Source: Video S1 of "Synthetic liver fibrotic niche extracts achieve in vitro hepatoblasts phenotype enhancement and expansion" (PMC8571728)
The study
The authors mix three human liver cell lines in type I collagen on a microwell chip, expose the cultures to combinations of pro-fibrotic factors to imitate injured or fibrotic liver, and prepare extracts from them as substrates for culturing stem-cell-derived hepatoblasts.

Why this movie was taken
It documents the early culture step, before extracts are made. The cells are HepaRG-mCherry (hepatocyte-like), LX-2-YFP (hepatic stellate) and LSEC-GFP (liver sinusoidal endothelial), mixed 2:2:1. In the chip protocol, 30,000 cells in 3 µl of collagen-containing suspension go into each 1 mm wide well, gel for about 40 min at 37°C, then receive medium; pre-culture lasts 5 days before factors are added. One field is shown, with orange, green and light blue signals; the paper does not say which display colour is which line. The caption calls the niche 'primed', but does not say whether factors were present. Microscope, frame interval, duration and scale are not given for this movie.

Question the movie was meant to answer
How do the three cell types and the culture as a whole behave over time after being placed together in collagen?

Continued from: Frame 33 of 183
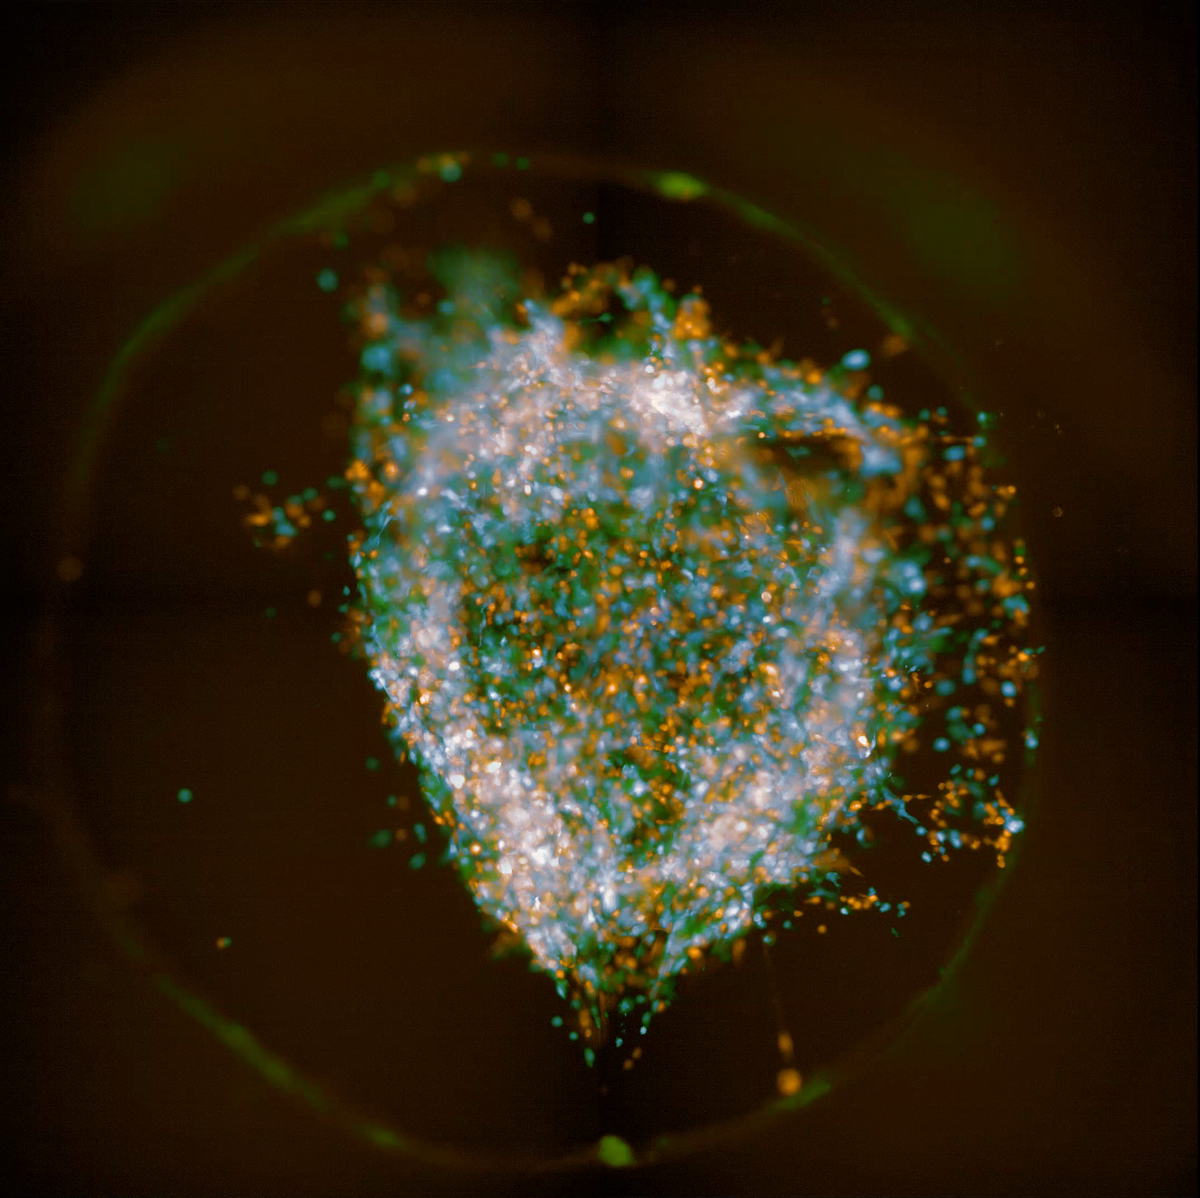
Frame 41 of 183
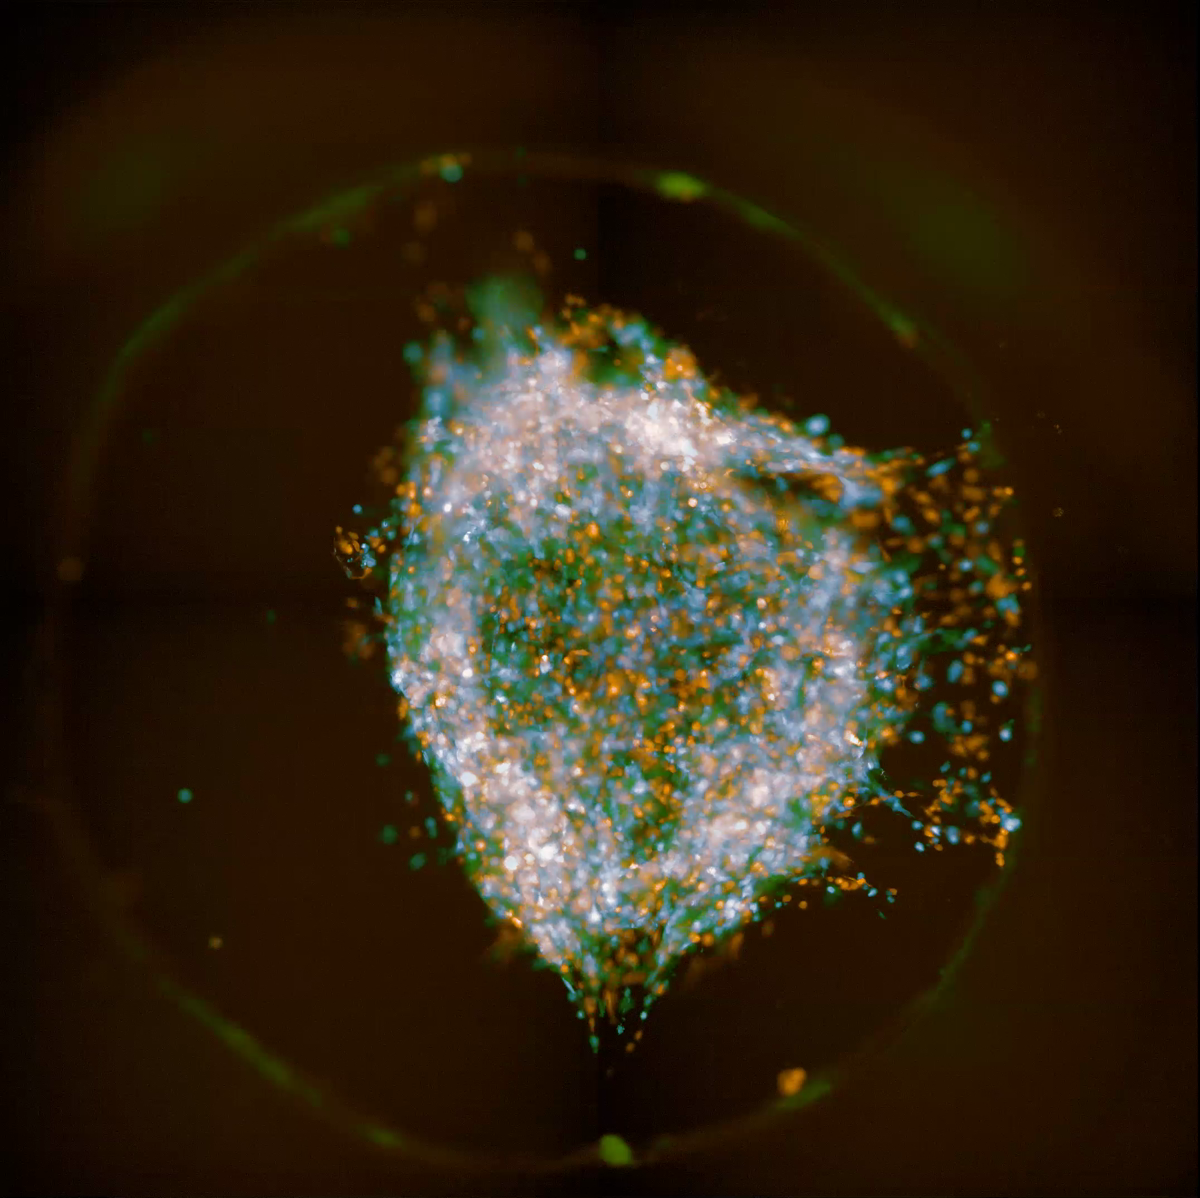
The gel keeps contracting, and one of its last wall tethers has now failed. The strand to the cluster on the lower wall is gone, and the cell that sat along it now lies against that cluster, which fits a stretched link that broke or let go and recoiled. The fringe on the opposite wall still holds, and the lower tip barely shifts. At the upper end of the fringe, cells now line up in a narrow bundle between gel and wall, as expected where tension runs between a contracting body and an anchor.

The upper border and upper free side move in most. The small outlying cluster travels about twice as far as the nearby border, nearly reaching it and tightening as it goes. My earlier picture of simple towing is therefore incomplete: the matrix between them is probably shortening too, perhaps pulled by the cluster's own cells. More distant stray cells hardly move.

The three labels remain intermingled, so compaction still shows no clear sorting.

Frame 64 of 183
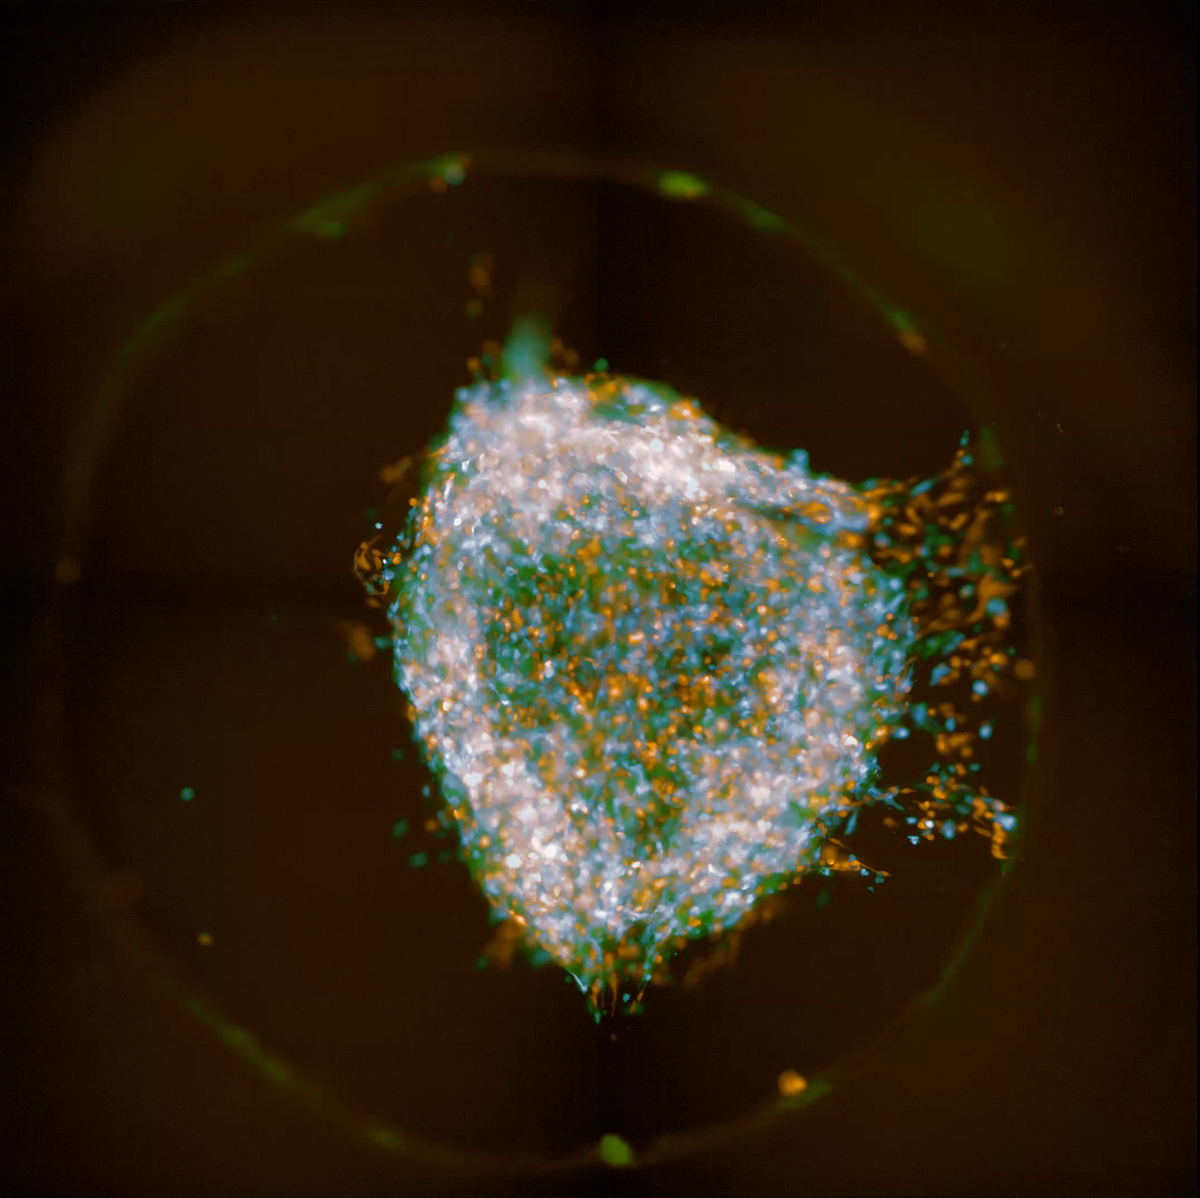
The culture keeps compacting, but now mainly from its unanchored upper end. That border retreats by about 5% of the well's width and smooths into a convex edge, while the main free side and the edge facing the wall fringe hardly move and the lower tip shortens slightly. The slit beside the upper tension bundle nearly closes, so this once separate strand is being drawn into the body. Density probably resists further shortening in the packed margin, though a balance with the remaining anchors could also hold the sides.

The fringe cells have changed shape: many that were rounded are now spindles, especially in one labelled population, and the outlying cluster carries longer processes. They are probably spreading and aligning on strained collagen, which could help the fringe hold. Roundness was therefore partly a stage of spreading, which weakens my early use of it to suggest HepaRG; the newly elongated population could be LX-2.

The labels remain intermingled within the body.

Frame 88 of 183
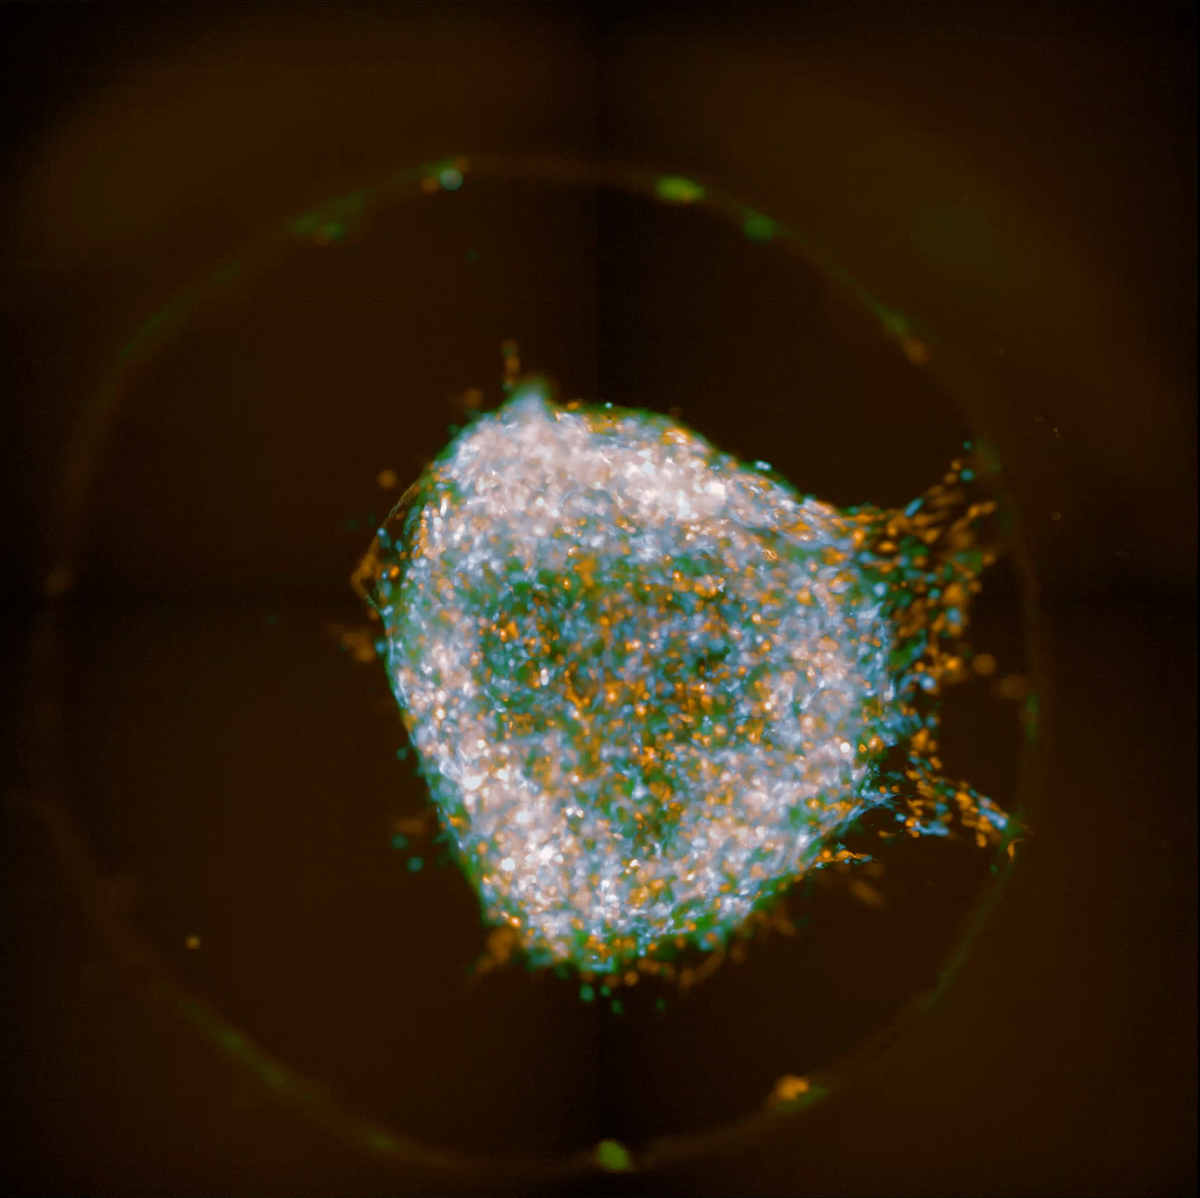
The culture is losing much of its last wall grip and rounding up. The pointed lower tip withdraws first into a blunt, convex end, while the upper border sinks by only a few percent of the well's width. The middle of the wall fringe then peels inward, leaving its upper and lower ends close to the wall. The lower end narrows into a tapered strand of aligned cells, as expected where remaining tension gathers onto few adhesions.

The fringe closes on itself and on the body, filling many of the gaps between them, so its cells are probably shortening the shared collagen as well as being pulled. Their spreading may therefore have loaded the wall adhesions, rather than only helping them hold as I suggested. On the opposite side, the outlying cluster is now linked to the body by thin, curved cells.

Most of the body shifts little, consistent with a packed matrix resisting further compaction. The labels remain intermingled there, although one population still dominates the fringe.

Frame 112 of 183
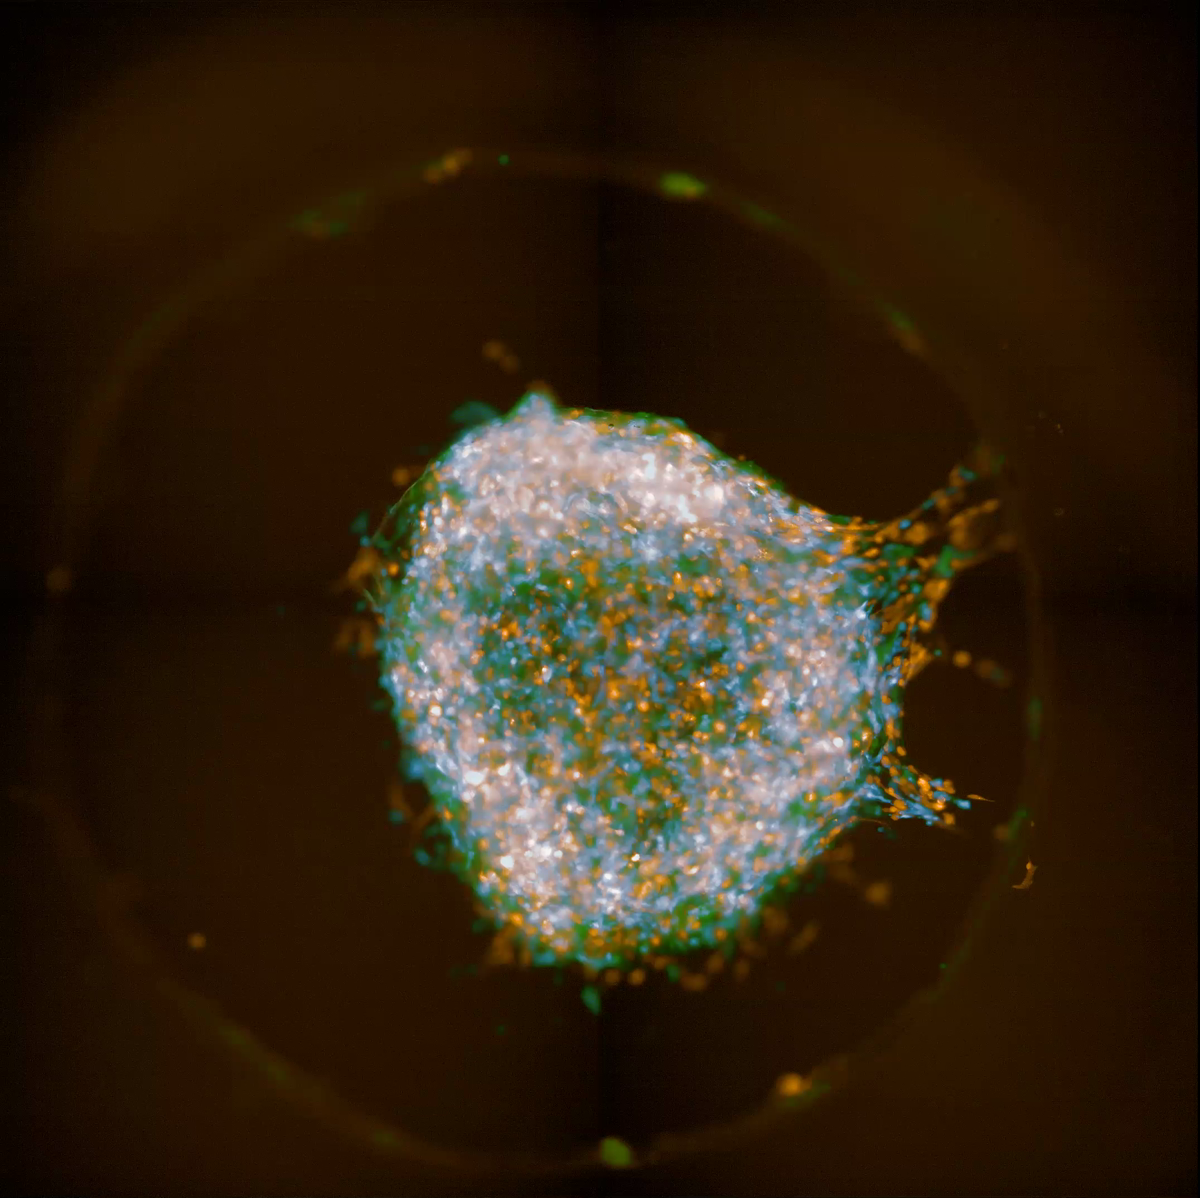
The culture has now lost its lower wall anchor, leaving the upper end of the fringe as its main visible hold. The tapered strand first stays stretched to the wall, then lets go and shortens by about 5% of the well's width into a blunt stub, while a curved cell stays behind near the wall. This fits failure of the last few adhesions, or of the matrix beside them, under concentrated tension.

The body's outline barely changes through this release. That favours packed matrix resisting compaction over my alternative that remaining anchors were holding the sides, although adhesion to the well floor could also keep it in place.

The fringe keeps shortening. Its middle is drawn into a concave edge against the body, and two loose cells facing it move inward too. Upward, its cells elongate into narrower bundles reaching toward the wall, as expected where the remaining load gathers. The body remains mixed, without clear sorting.

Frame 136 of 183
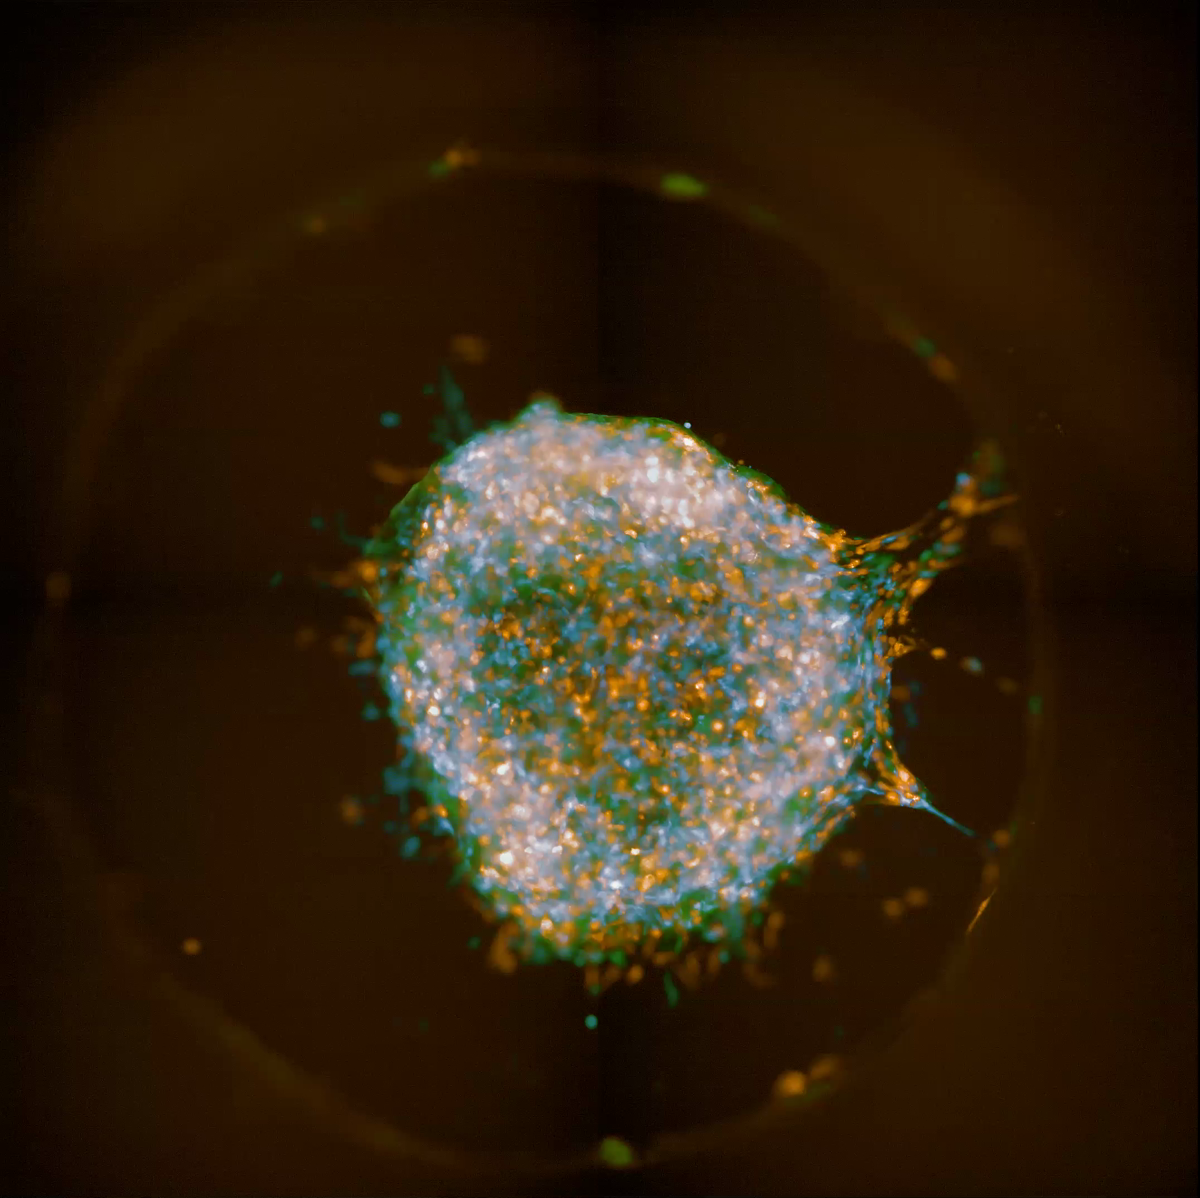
The culture is changing from whole-body compaction to activity at its edges. The packed body keeps almost the same outline, while the fringe tightens against it and its upper hold condenses into a narrower cord, as expected when load passes to fewer attachments.

At the lower stub, cells draw back by about 4% of the well's width into a sharp cone. A thin process then lengthens from it and, with blurred cells ahead, nearly spans the gap to the wall. The stub was blunt and free beforehand, so a cell extending along leftover collagen is likelier than a stretched tether. The curved cell near the wall straightens and shifts along the rim, probably by crawling.

Around the free side, single cells and processes appear outside the body, mostly of the population that looked most elongated at the start. Their blur places them at another depth, so they are probably migrating out on the well floor.

The labels are also no longer distributed alike. On the free side, a thin sheet of another population fills much of the pocket between the body and the outlying strand, as if lining a surface. Meanwhile the early spindle population's signal falls by nearly a fifth in the core but hardly at the rim. Overall bleaching would not spare the rim, so stress, reporter loss or outward movement are possible.

